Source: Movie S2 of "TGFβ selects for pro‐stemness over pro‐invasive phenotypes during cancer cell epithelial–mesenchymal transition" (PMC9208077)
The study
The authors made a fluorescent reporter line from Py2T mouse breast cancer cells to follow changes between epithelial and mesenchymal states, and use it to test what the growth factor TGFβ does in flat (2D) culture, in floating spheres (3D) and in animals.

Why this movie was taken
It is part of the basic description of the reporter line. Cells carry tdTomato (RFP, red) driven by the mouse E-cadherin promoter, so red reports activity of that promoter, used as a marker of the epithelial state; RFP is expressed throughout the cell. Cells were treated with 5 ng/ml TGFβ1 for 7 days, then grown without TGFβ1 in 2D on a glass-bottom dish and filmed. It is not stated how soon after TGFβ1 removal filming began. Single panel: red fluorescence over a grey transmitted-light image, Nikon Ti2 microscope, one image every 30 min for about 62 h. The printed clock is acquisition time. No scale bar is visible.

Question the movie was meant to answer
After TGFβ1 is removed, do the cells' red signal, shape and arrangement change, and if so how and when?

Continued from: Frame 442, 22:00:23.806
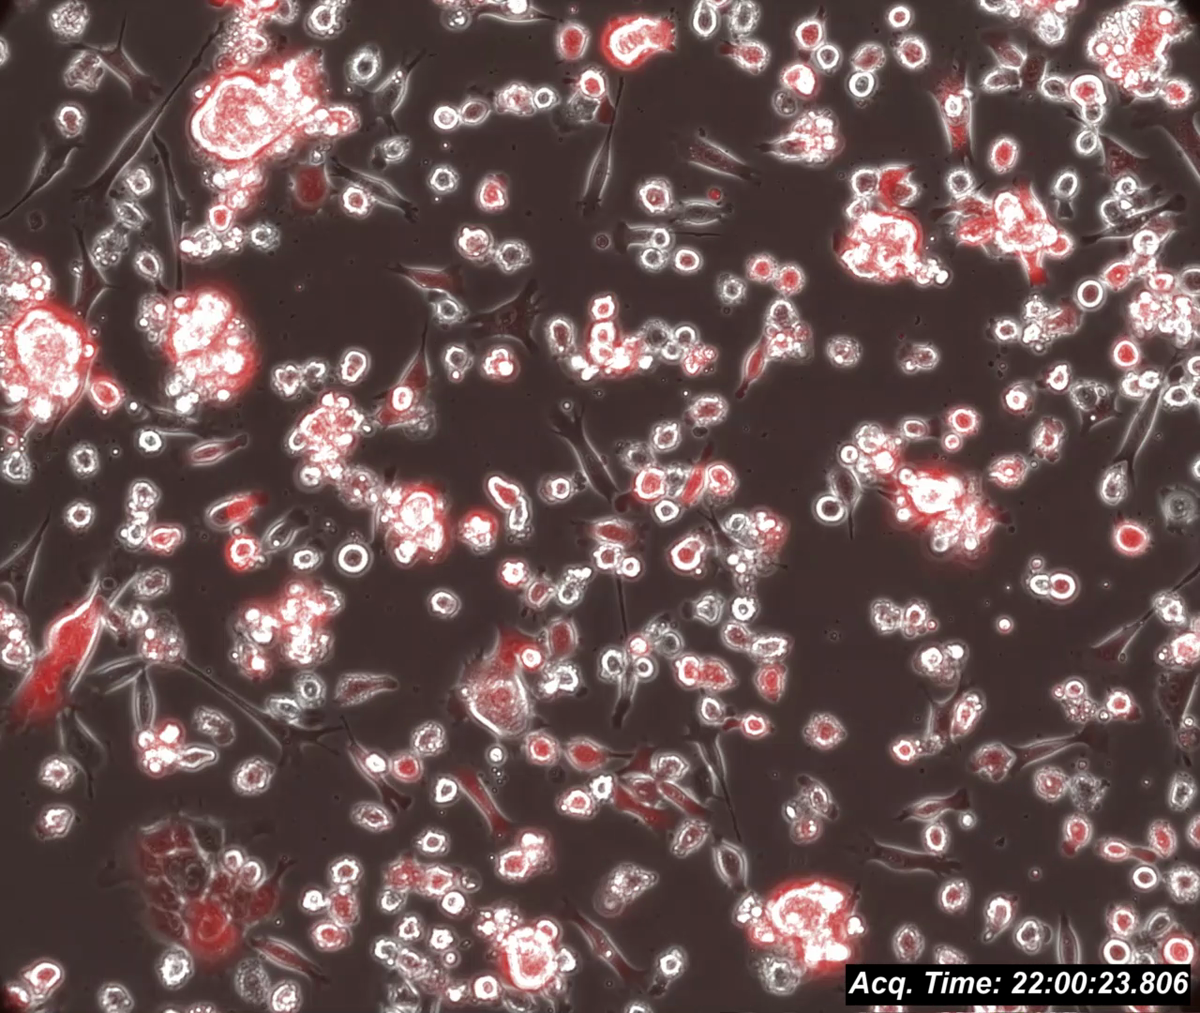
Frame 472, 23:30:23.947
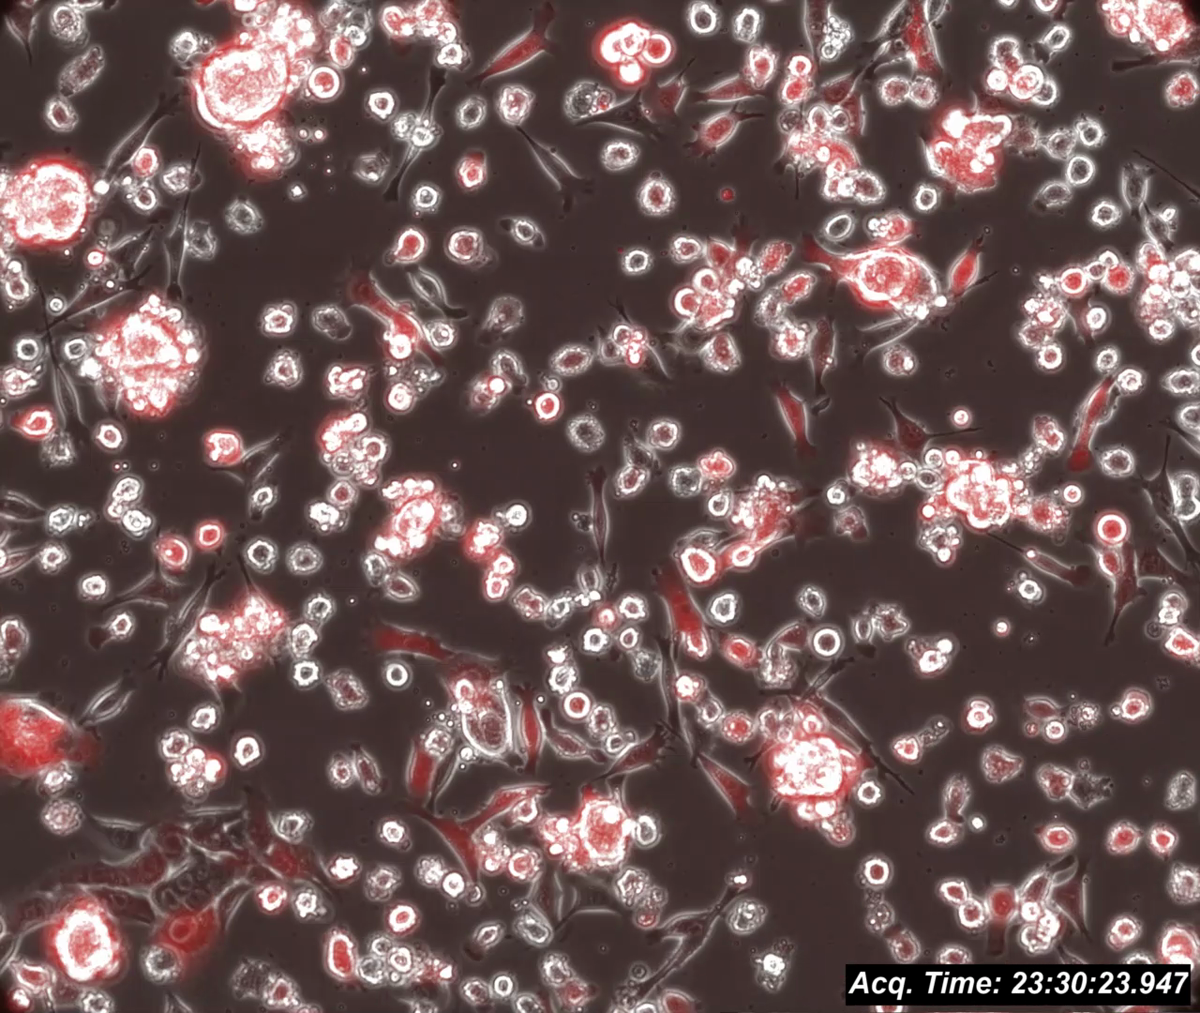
The tdTomato-rich cells are gaining attachment and spreading, but they are not yet closing into a stable sheet. The lower-left island extends pointed edges by 22:30 and by 23:30 has stretched into a long, thin band in which neighbouring cell outlines still touch. This changes my last reading: its drawing-in at 22:00 was a pause, so the island cycles between contraction and spreading. A compact bright cluster lies against it from 23:00. It probably moved in from outside, because a rounded, labelled mass already shows at the field's lower edge just beneath the island at 22:30, and the island keeps its own brightest cell.

Near the centre, more flat, elongated cells with clear tdTomato lie around and between clusters. They have probably crawled out of clusters or attached from the round pool, and show again that promoter reporting does not require a compact epithelial shape.

Cluster contacts remain temporary: the two upper-right clusters touch by 23:00 and part by 23:30, one of them flattening with tapered ends. Weakly labelled spindles and many round cells persist.

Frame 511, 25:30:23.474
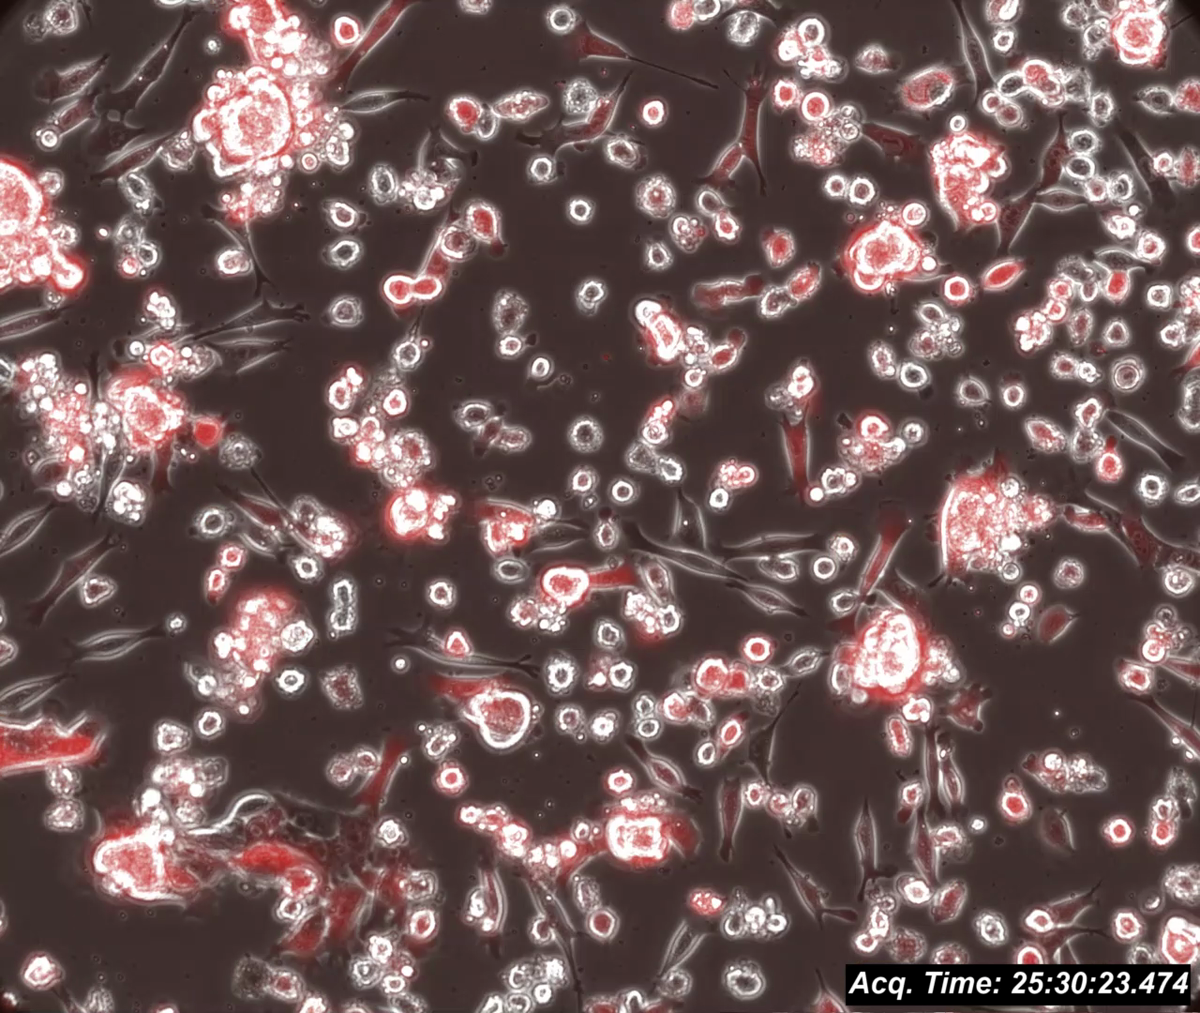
The tdTomato-rich cells are strengthening contacts in a few places, while mesenchymal-shaped cells remain active beside them. At the lower left, the island shortens from a thin band into a broader group by 24:30. The compact cluster beside it sends out a tail by 25:30 that meets strongly labelled cells in the island, so the two are probably joining. The island's brighter signal then may partly reflect cells piling up rather than new promoter activity. The left-edge mass is flat, elongated and strongly labelled by 25:00, which strengthens the case for abundant reporter there.

Spreading elsewhere is reversible: the upper-right cluster with tapered ends largely rounds up by 24:00, draws in its last flat foot by 24:30 and stays compact, as contractility would do when substrate adhesion is weak. An oval, weakly labelled group below the centre also becomes a smooth ball by 24:30.

Slender, weakly labelled spindles line up near the centre by 25:30, having probably migrated in or spread from round cells. Mesenchymal morphology therefore still persists a day into filming. Across all flat cells, average tdTomato is near its lowest, about half its starting level, so these bright patches are exceptions. Round cells have become more numerous, with division a likely contributor.

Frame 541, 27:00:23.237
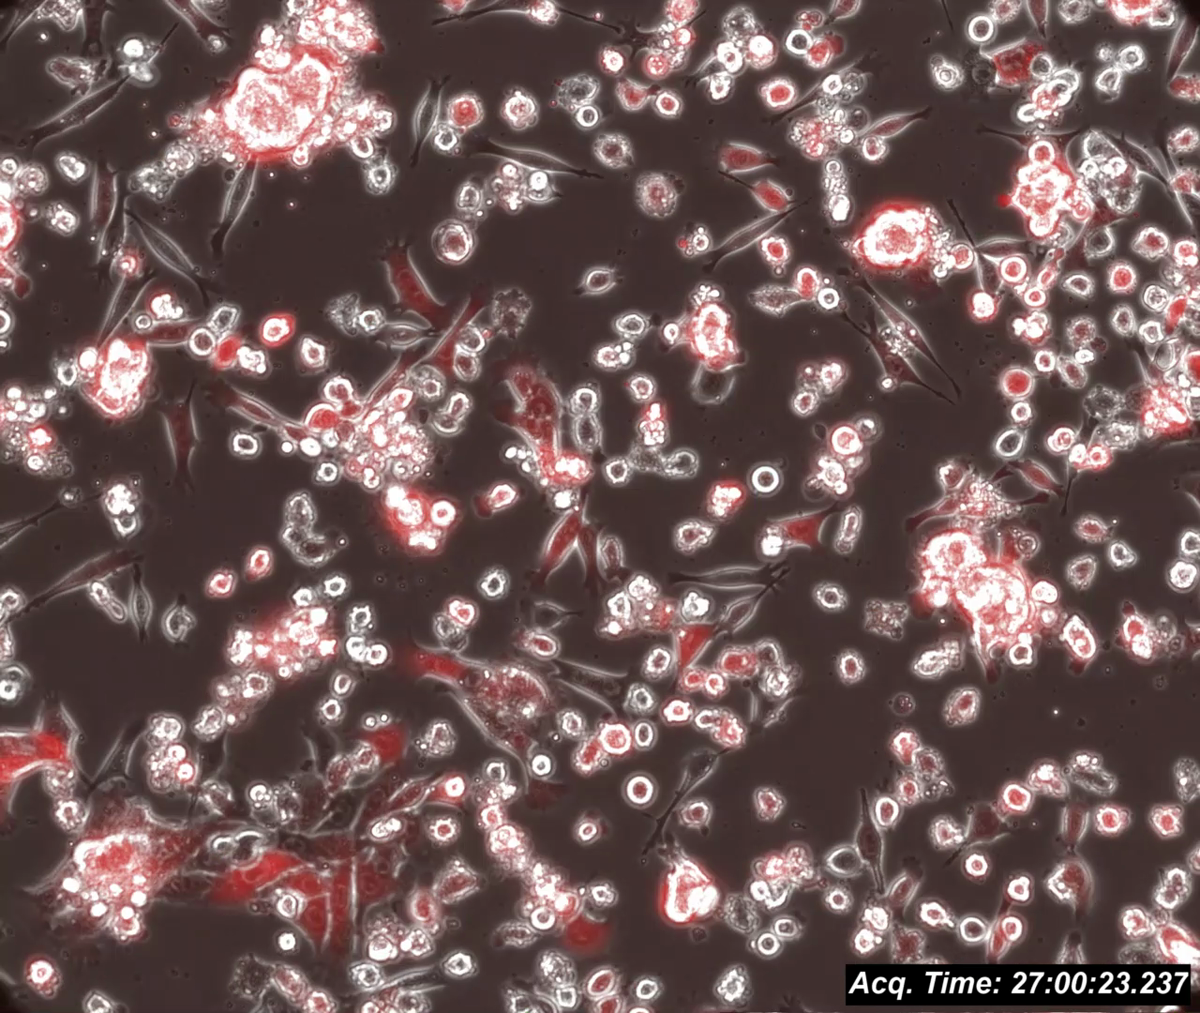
The tdTomato-rich cells are attaching more firmly at the lower left, where the island and the compact cluster beside it now look like one group. By 26:00 the island's cells lie flat, with strong tdTomato and straight shared borders, and by 27:00 the cluster has loosened and spread a thin fringe over the glass. Because these flat cells stay bright, piling up, which I suggested last time, explains their signal less well. They probably hold abundant reporter, whether newly made or retained.

A rounded group left of centre also flattens after 26:00 into a tapered, dimmer patch, as thinning would predict. On the right, two large clusters compact separately at 26:00, touch by 26:30 and are pressed together by 27:00. Earlier contacts of this kind broke, so lasting fusion is unproven.

Elongated tdTomato-positive cells, weakly labelled spindles and many round cells persist, so cohesion with spreading is still local and promoter activity does not track shape.

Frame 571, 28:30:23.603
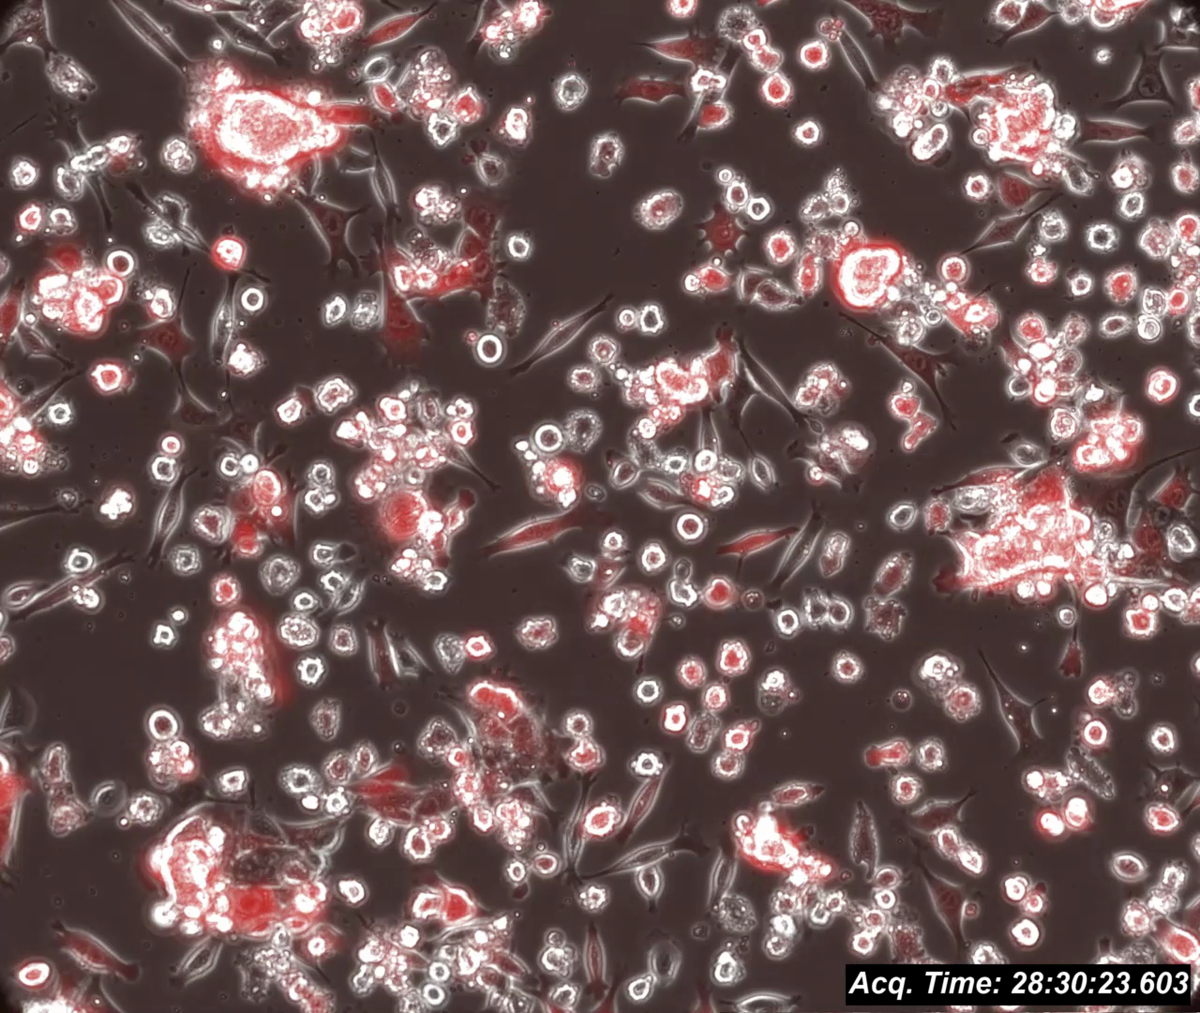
Two tdTomato-rich clusters on the right have probably joined, and the combined group is now attaching to the glass. The clusters pressed together at 27:00 form one elongated mass by 27:30. This mass broadens with pointed corners by 28:00, then by 28:30 lies as a wide, angular patch with a flat, labelled margin. Contact lasting ninety minutes while the edges pull outward suggests firmer cell–cell adhesion than in earlier brief contacts, with protrusion and substrate adhesion now outweighing contractility there. E-cadherin junctions may hold it together, but the reporter cannot show them.

The lower-left island does the opposite: its flat cells draw in, and by 28:30 a bright, rounded rim surrounds a thinner centre. My reading that it was attaching more firmly was premature; its spreading is still reversible.

Elongated cells with clear tdTomato lie near the centre, and weakly labelled spindles and many round cells persist. Promoter reporting and shape thus remain uncoupled, without population-wide reversion.

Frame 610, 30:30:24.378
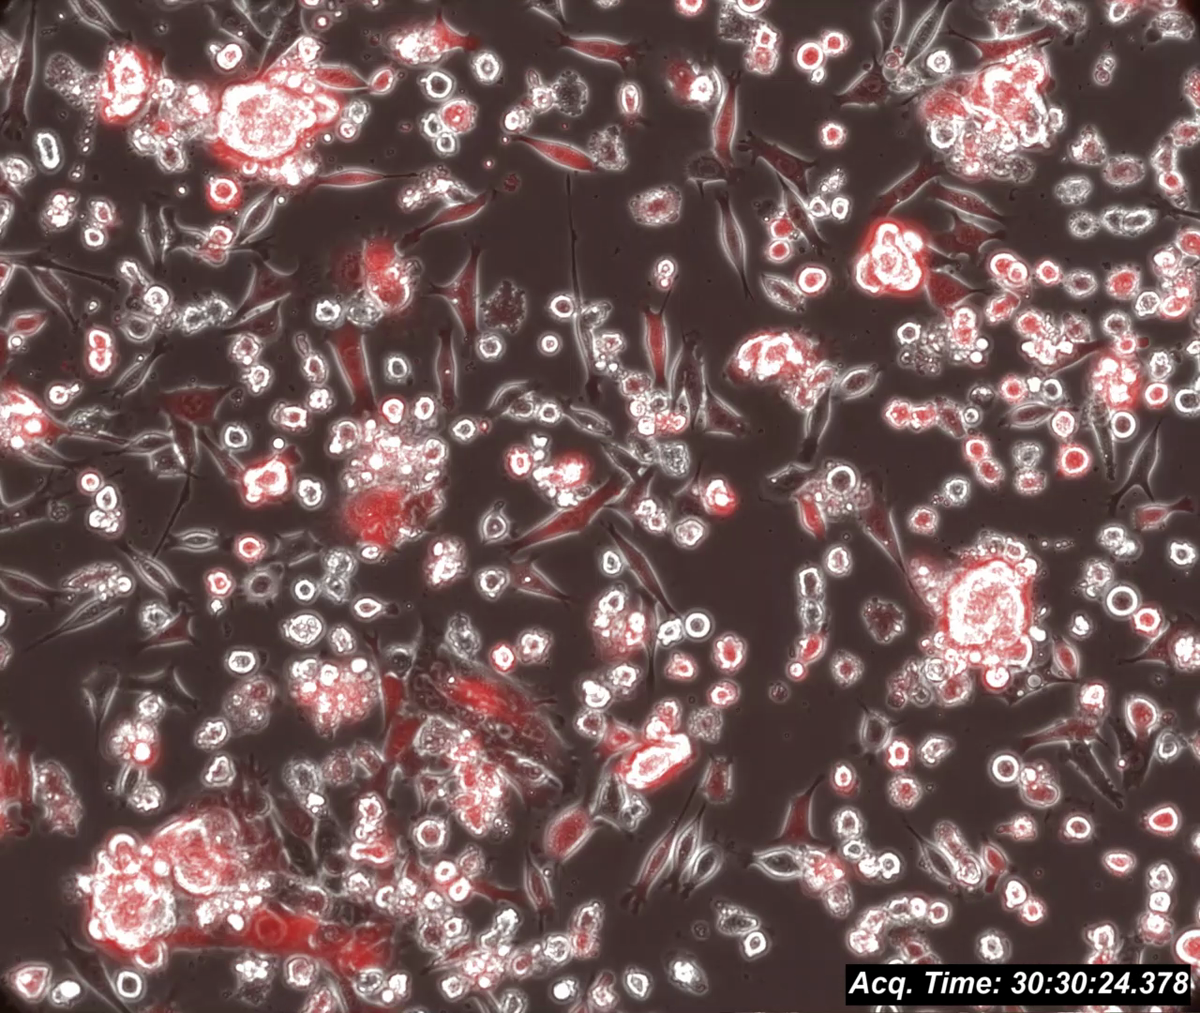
The tdTomato-rich cells on the right stay bound together but lose their spread form. Their angular patch rounds up by 29:00 and is a compact ball with a rim of small rounded bodies by 30:30. Having held as one mass for three hours, they have probably truly fused, but my suggestion that substrate adhesion was winning was premature: contractility still overrides it.

At the lower left, a compact cluster enters from the field's edge by 29:00 and lies against the island by 30:30. Along the island's lower margin, flat cells stretch into a long band that keeps strong tdTomato. Nearby, toward the centre, another group flattens by 29:30 and still holds brightly labelled, elongated cells at 30:30. Thin cells this bright must contain substantial reporter, new or retained.

Elongated single cells with tdTomato now seem more numerous, perhaps because round cells attached or promoter activity recovered before shape. Weakly labelled spindles and round cells persist, so reversion remains incomplete.

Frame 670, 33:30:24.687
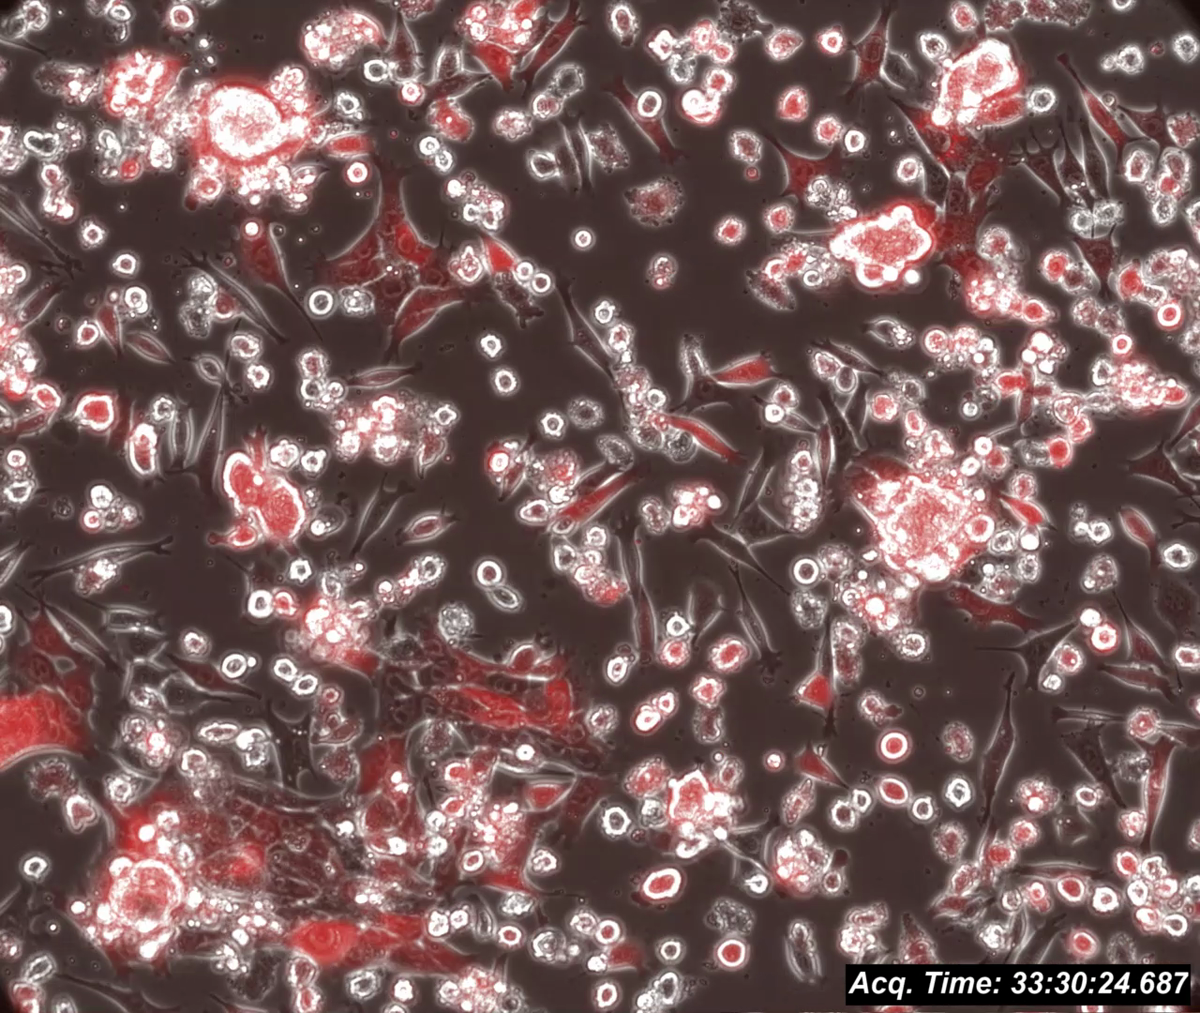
The tdTomato-rich cells are spreading as cohesive groups in more places, the strongest sign so far of epithelial-like organisation. At the lower left, the island stays compact until 31:30, then opens from 32:00 into a broad, thin patch of packed cells that nearly meets the flat group toward the centre by 33:30; a rounded cluster still sits on its outer side. In the upper left, a small group flattens by 31:30 into a patch with visible shared borders, then stretches into a star shape by 33:30, so adhesion there is holding against the pull of protruding edges.

On the right, two clusters draw together by 31:30 and share one smooth outline by 33:00, suggesting true fusion. Flat, tdTomato-positive cells now bridge most of the gap to the cluster above. The larger fused mass begins to extend a flat margin again.

The area of flat, tdTomato-positive cells now rises by about two-thirds, the first sustained gain after its long low. These cells are barely brighter than before, so spreading of already labelled clusters explains most of it and any promoter increase is modest. Weakly labelled spindles and round cells persist, and earlier patches retracted, so this gain may not last.

